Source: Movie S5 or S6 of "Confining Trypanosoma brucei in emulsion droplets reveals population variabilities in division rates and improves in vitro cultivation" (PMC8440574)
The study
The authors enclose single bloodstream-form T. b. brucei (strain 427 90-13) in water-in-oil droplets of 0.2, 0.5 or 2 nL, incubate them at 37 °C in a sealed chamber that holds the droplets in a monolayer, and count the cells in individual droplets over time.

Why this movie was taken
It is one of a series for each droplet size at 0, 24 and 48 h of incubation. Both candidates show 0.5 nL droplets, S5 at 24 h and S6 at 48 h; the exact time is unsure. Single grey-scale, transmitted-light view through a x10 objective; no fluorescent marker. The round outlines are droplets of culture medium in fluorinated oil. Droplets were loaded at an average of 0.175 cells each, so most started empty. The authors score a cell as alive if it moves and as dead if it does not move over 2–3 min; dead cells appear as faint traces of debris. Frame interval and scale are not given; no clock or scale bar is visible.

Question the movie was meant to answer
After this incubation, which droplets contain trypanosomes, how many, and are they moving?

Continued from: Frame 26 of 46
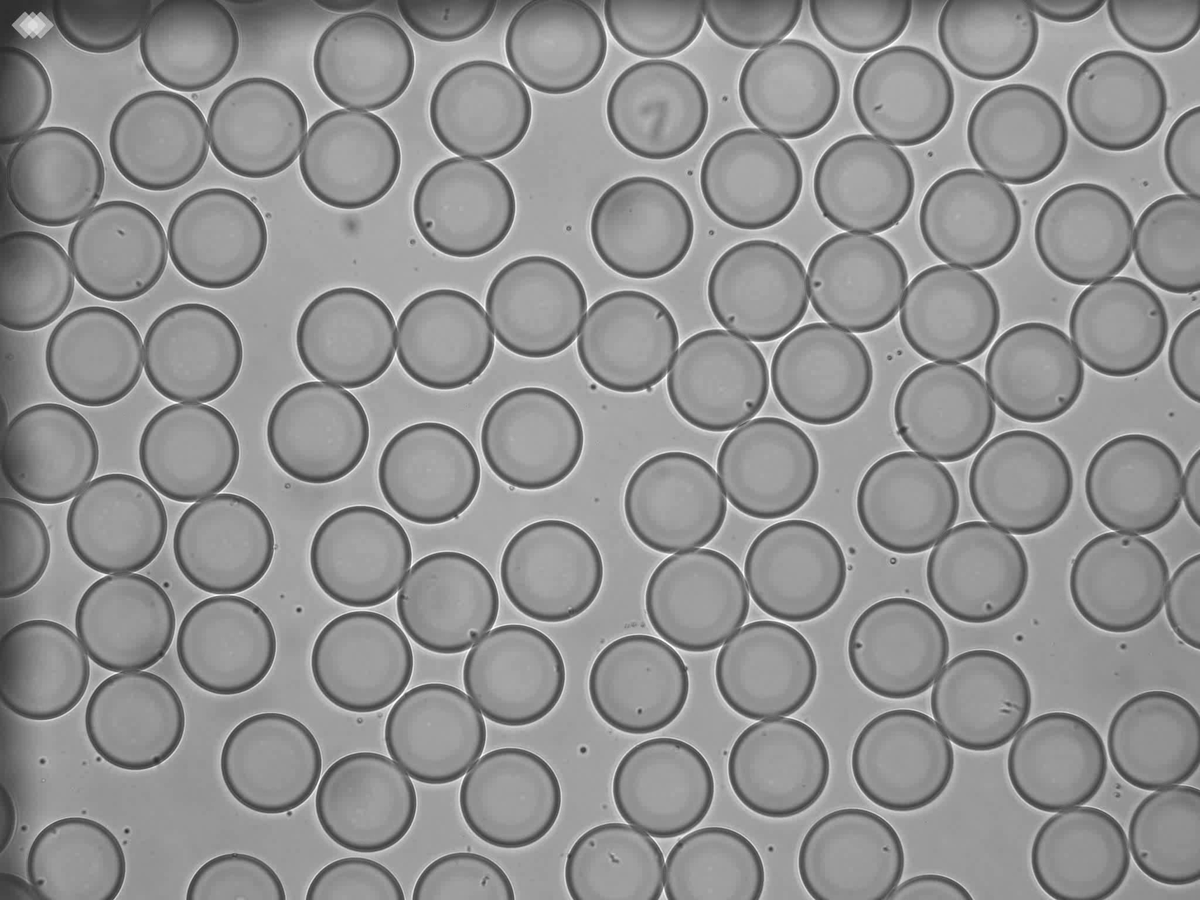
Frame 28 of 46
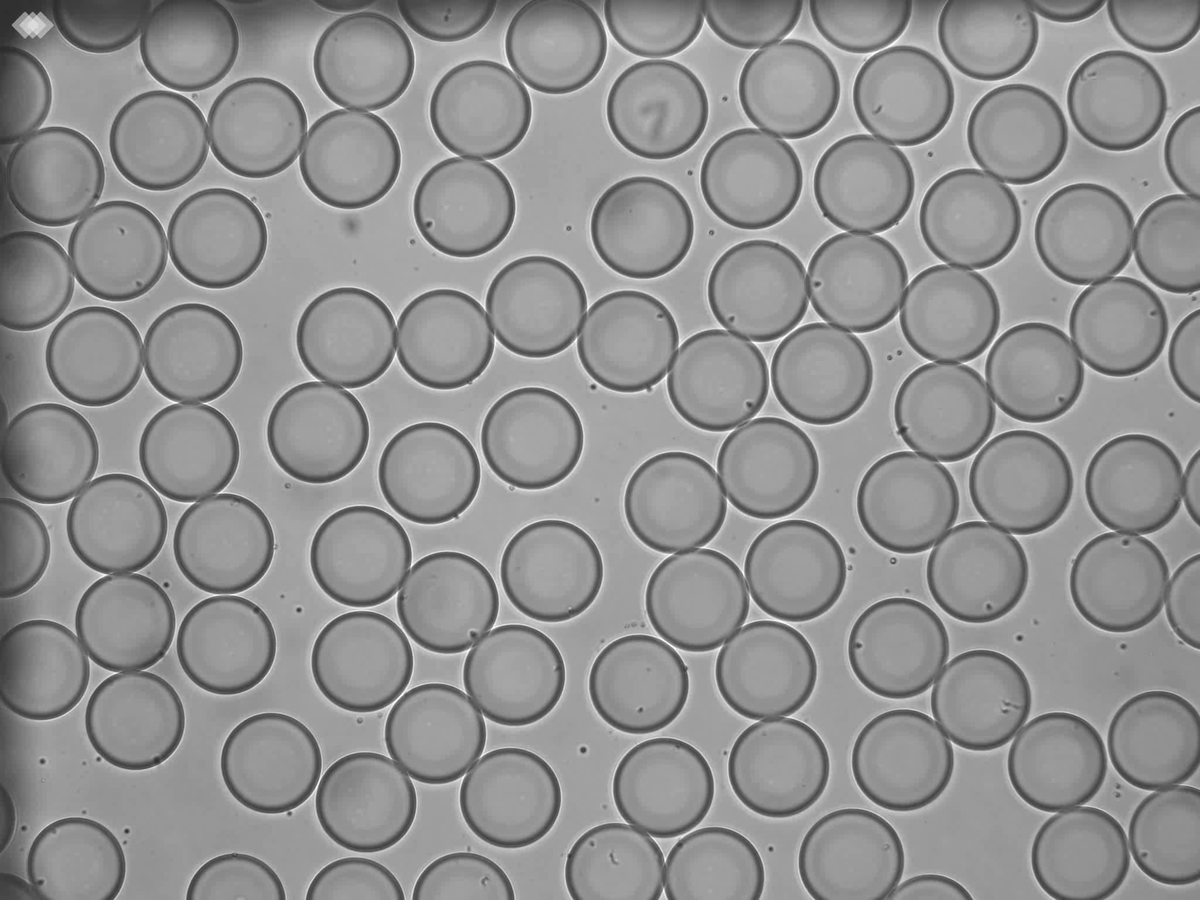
The living trypanosomes go on flexing, and over these two steps the clearest bending is in the middle bottom-edge droplet, where the kinked form becomes a smoother hook. A slender body with a beating flagellum along its length can curl like this, whereas a rigid particle that merely rotated would not. The left-hand cell lengthens into a slanted rod and then closes to a short, steep form, so it changes posture faster than the frames can follow and its beat rate cannot be read from them.

In the lower-right droplet the two bodies change angle but keep their gap. Near the upper rim of the far upper-right droplet the marks go on shifting and stretching, as they have from the start, so a living cell, or two, is likely there. The centre-left cell now touches the rim of its droplet, and its outline merges with the dark edge; it has swum there rather than faded. The other left-side droplets show no cells or movement, consistent with sparse loading, though a dead cell's faint debris could be missed. No cell travels across its droplet.

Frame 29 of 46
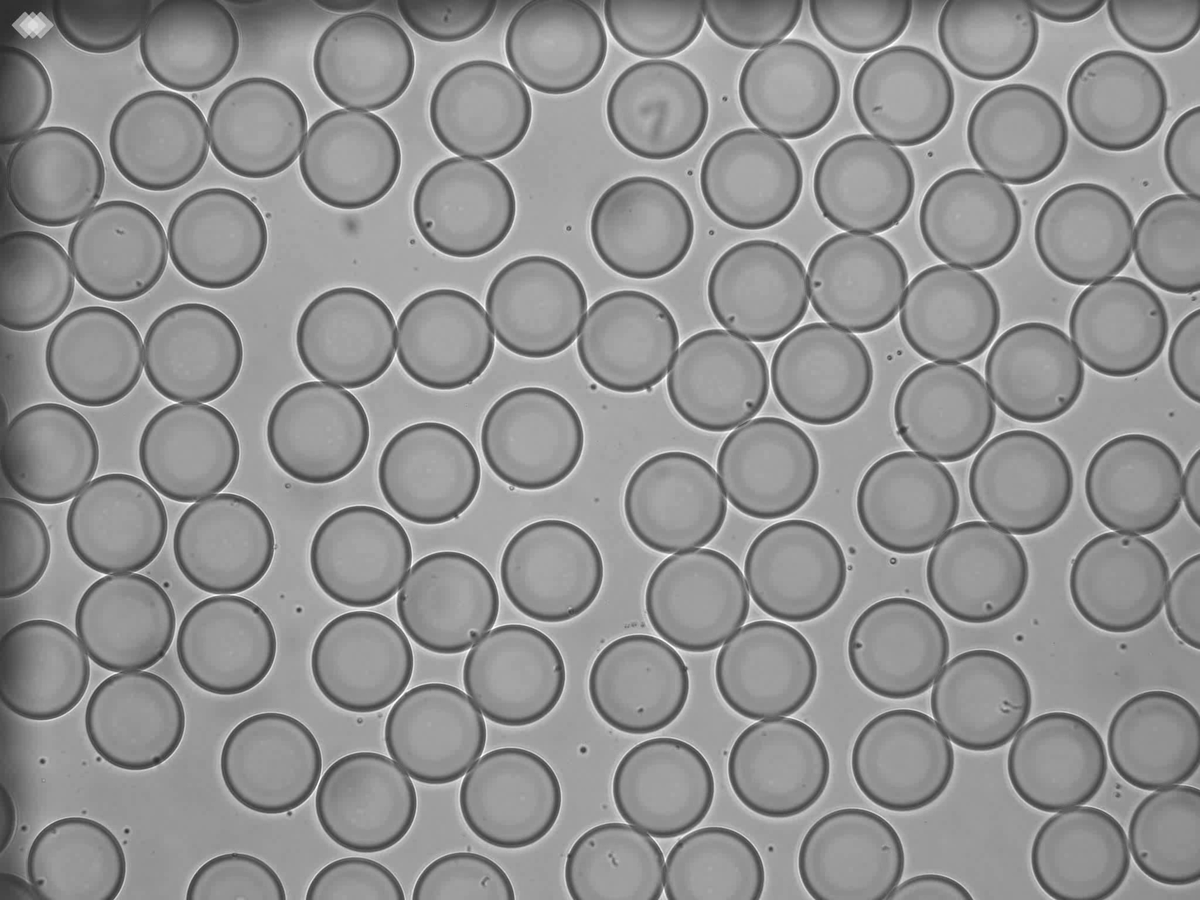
The trypanosomes are still bending and rolling in place, and in this single step several turn at once. The upper-right cell swings from a slanted, kinked rod to a shorter and much flatter one at the same spot, while rim specks in the droplets just below keep their shape. The left-hand cell swings from nearly upright to a flat, shallow hook. A flagellum beating along the body would turn and flex the cells this way.

The middle bottom-edge cell loses its smooth hook and becomes more crooked, which again suggests a flexible body rather than a rigid particle turning. In the lower-right droplet the shorter body curls under the rounded end of the longer one, so the pair looks tighter, yet a gap remains between them. The upper-central streak is unchanged, and no cell crosses its droplet.

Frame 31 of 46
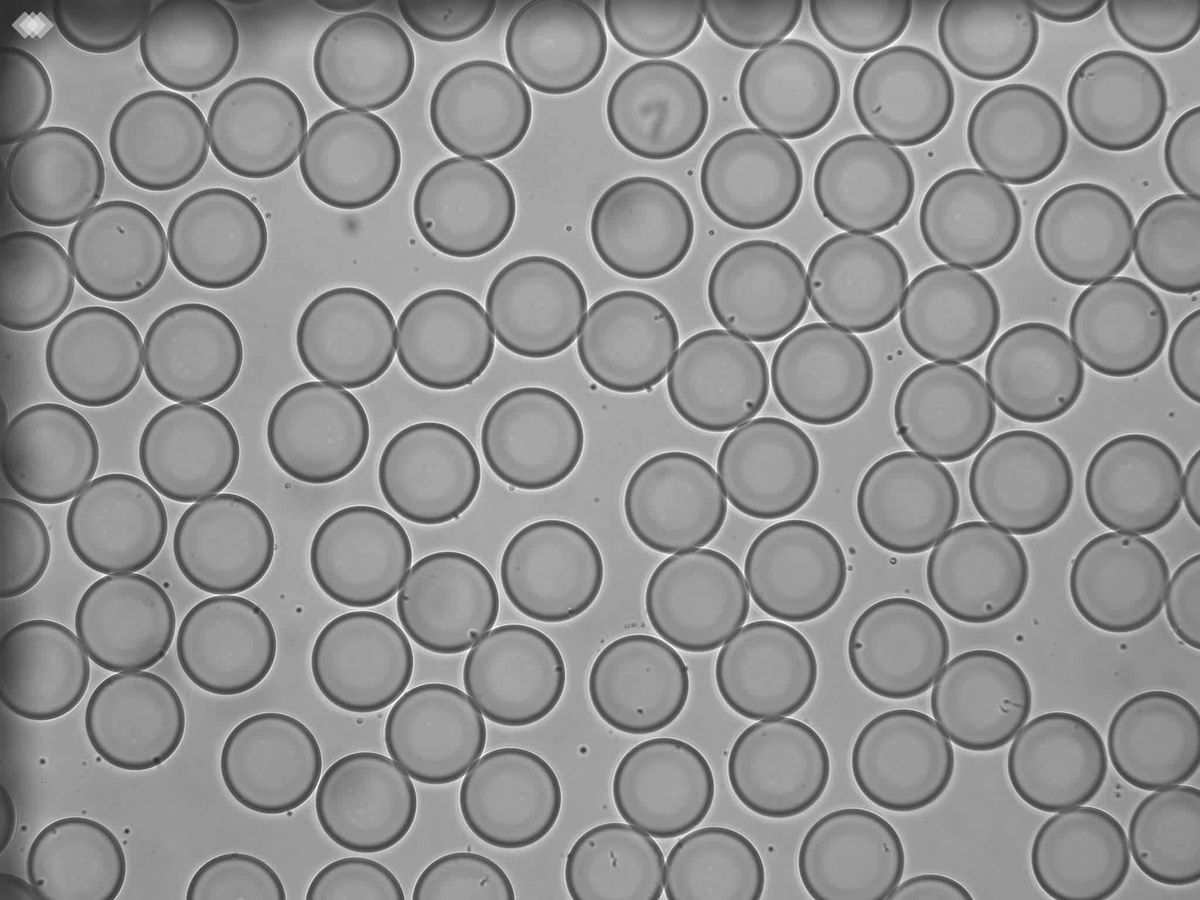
The central-chain trypanosome is clearly flexing. It stays compact for one step, then opens into a longer, broken or forked form at the same place, extending inward from the rim. Specks in the adjoining droplets keep their shape, so a field-wide focus change is unlikely. A slender cell rolling from partly end-on to side-on as its flagellum beats would fit, though a dividing cell cannot be excluded.

The upper-right cell, which had swung flat, returns to a steeper, longer slanted form, so the flattening was a passing posture. In the lower-right droplet the shorter body uncurls and the longer one straightens towards the rim, with the gap between them clear. The left-hand cell steepens and then stretches to one of its longest outlines, and the middle bottom-edge cell also changes angle. None crosses its droplet, so motility still produces reorientation with little visible travel.

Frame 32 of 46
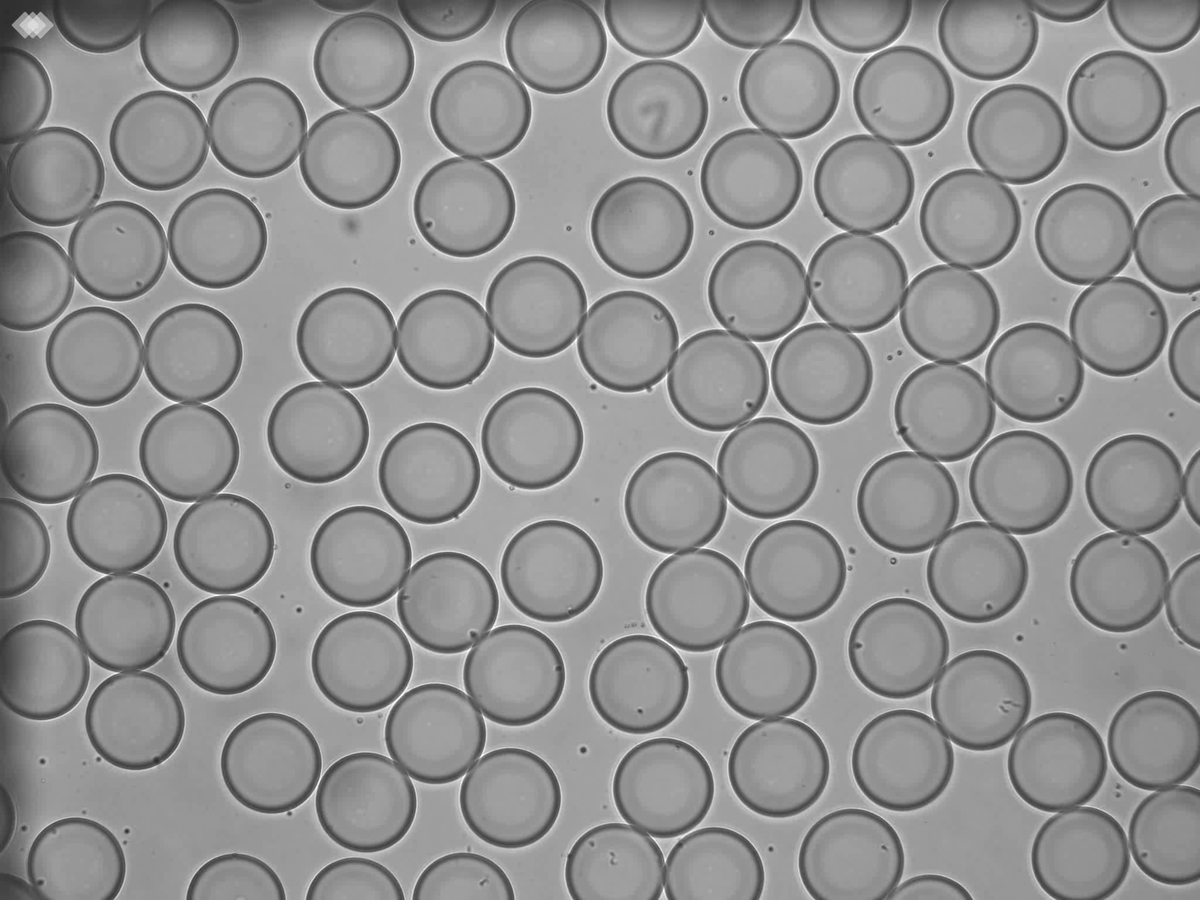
The trypanosomes keep changing posture with little travel, as slender cells would if their flagella bend and roll them. The left-hand cell turns from a thicker, steeper rod to a slightly flatter and shorter one, while the speck at its droplet's lower rim and the specks in the surrounding oil hold their form. This adds to the case for a living cell but says nothing about growth.

The middle bottom-edge cell curls from a more upright form into a bent one. The central-chain cell draws back into a compact hook, so its forked outline was a passing posture rather than lasting separation of two daughters. In the lower-right droplet both bodies lie at new angles beside the rim, still apart. The centre-left cell shows as a narrow point projecting from the left rim, where a broader knob had been, so it is still moving against the droplet surface. The neighbouring left-side droplets show no visible cells, and the upper-central streak keeps its broad form.

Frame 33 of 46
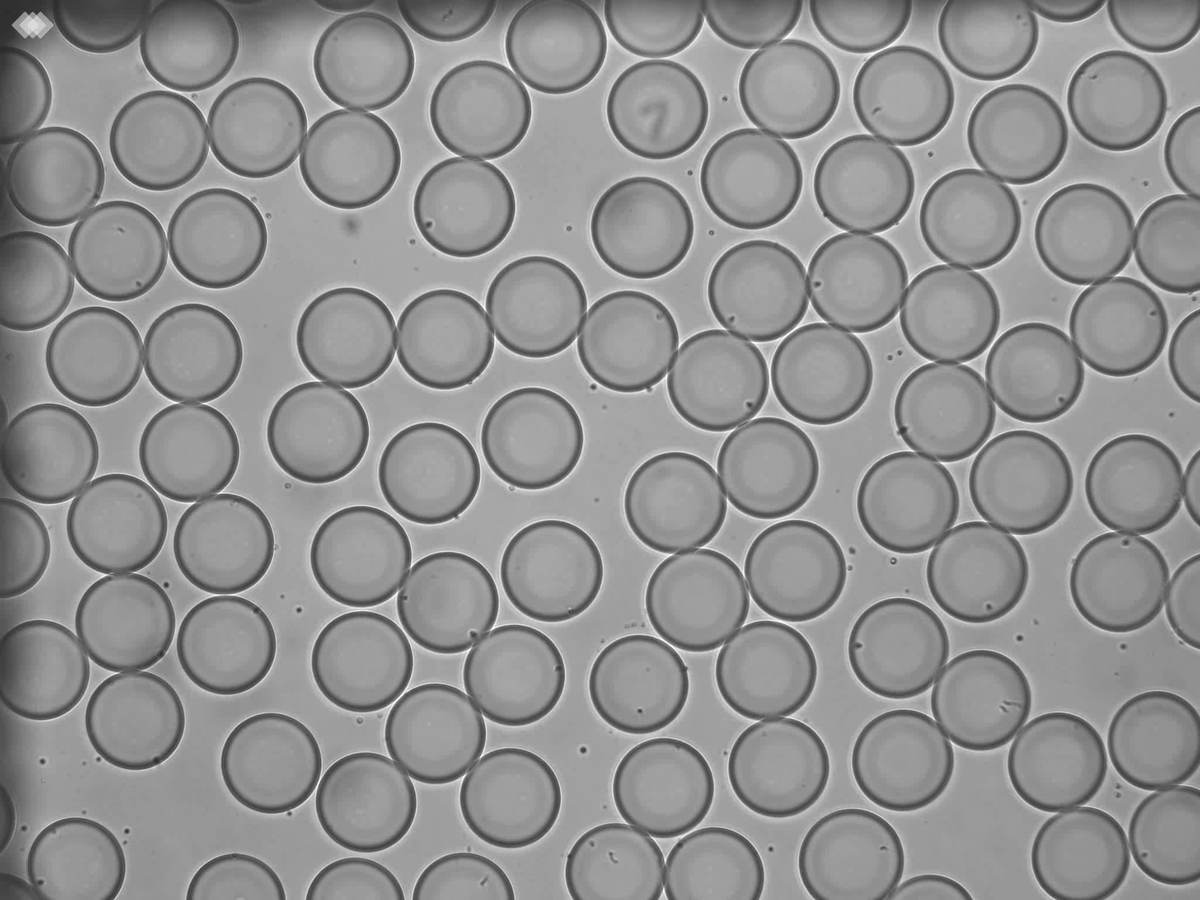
The trypanosomes are still flexing, and this step adds posture changes rather than growth. The central-chain cell opens from a compact hook into a thinner, fainter mark at the same spot, as if its beating flagellum had rolled part of the body out of focus. The middle bottom-edge cell unfolds from an S into a smooth, open curve. In the lower-right droplet the two bodies shift slightly and remain apart.

In the centre-left cluster, the mark at the left rim is the cell that began the movie about 10 µm inside the droplet and has worked its way to the edge. It changes now from a narrow point to a blunt knob, so it is a living cell pressed against the droplet surface, not a particle. The left-hand cell turns a little flatter. The other left and centre-left droplets show no swimming cell, which fits sparse loading, but faint debris from a dead founder could be missed.

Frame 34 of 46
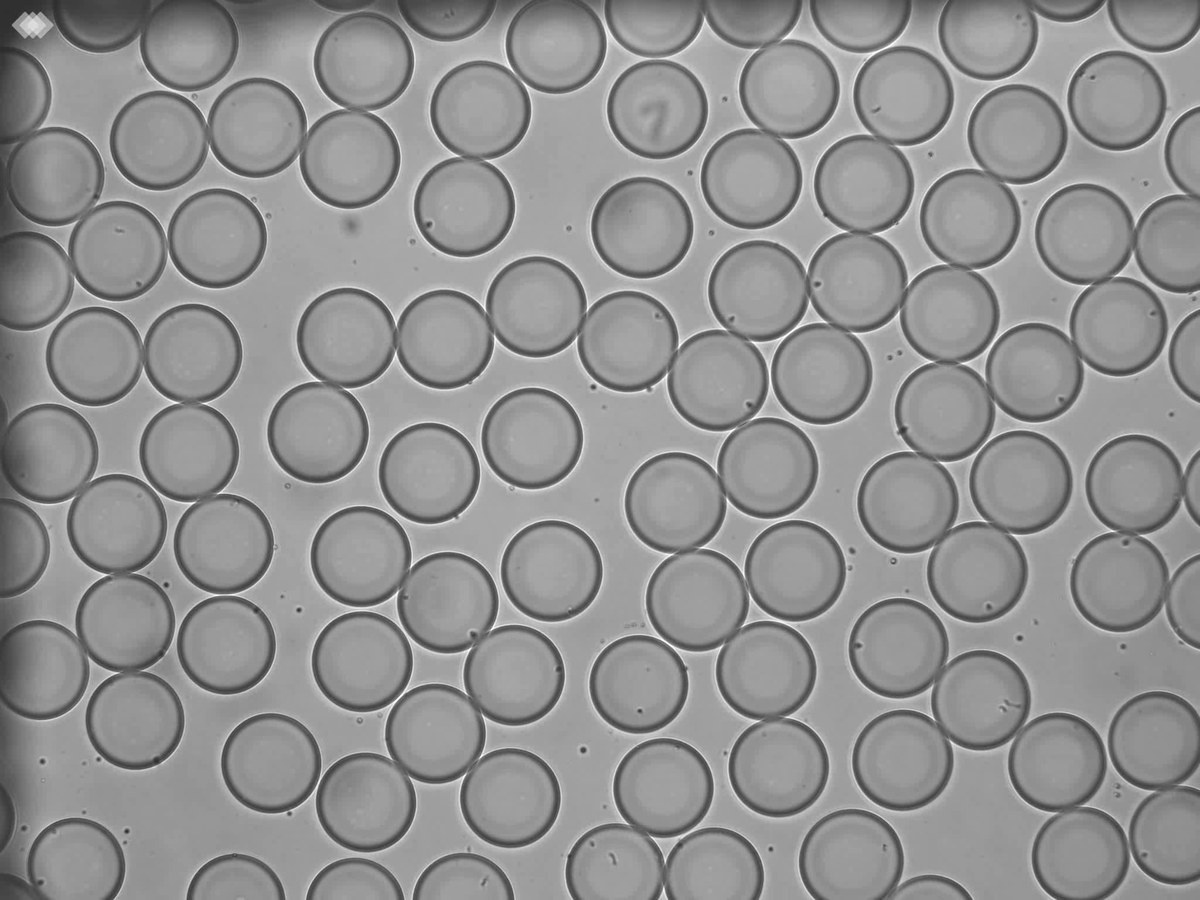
The trypanosomes in this part of the field remain active, though the changes in this step are modest. The upper-right cell tips from a slanted rod to a slightly flatter one at the same spot, while the rim specks in the droplets below keep their shape and place. A beating flagellum that turns the cell explains this better than a shift of focus, which would have altered the specks too.

The central-chain cell, which had looked thin and faint, is again a compact dark mark, as if it had rolled back into focus. Elsewhere the middle bottom-edge cell straightens from an open curve into a smooth rod, and the left-hand cell lies nearly flat.

Most droplets between the upper-right and central-chain cells show no swimming cell, and their fixed, round specks are probably particles. One step is far shorter evidence than the authors' 2–3 min test, so a dead or resting cell among them is not excluded. The upper-central streak stays unchanged, and no droplet shows growth or a completed division.

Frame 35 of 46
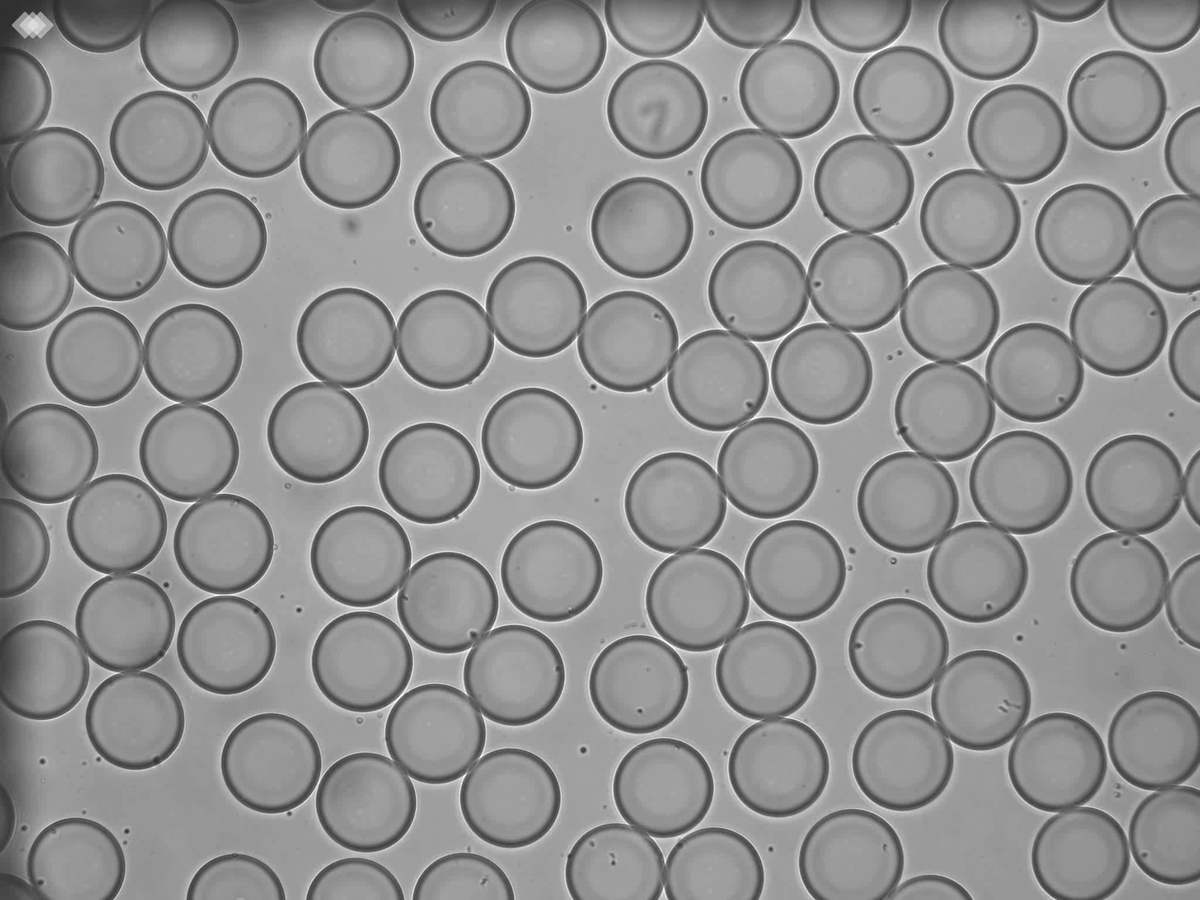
The trypanosomes outside the central-right cluster are still reorienting in place. The middle bottom-edge cell shortens from a drawn-out, curved form to a compact, two-lobed mark, and the upper-right cell becomes shorter and nearly flat. The left-hand cell turns from almost flat to a steep slanted rod. Flagellar beating that rolls a slender body partly end-on would explain the shortening, and similar changes have reversed before, so this is not evidence of death. In the lower-right droplet the shorter body lengthens and slants while the longer one keeps its bend, and the two remain apart.

The central-right droplets, by contrast, contain no visible swimming cell. Their rim specks keep the same shape and place, as inert particles would, so a field-wide focus shift does not explain the cells' changes. Most of these droplets probably started empty, although a faint dead founder could be missed. No cell crosses its droplet, and no division is visible.

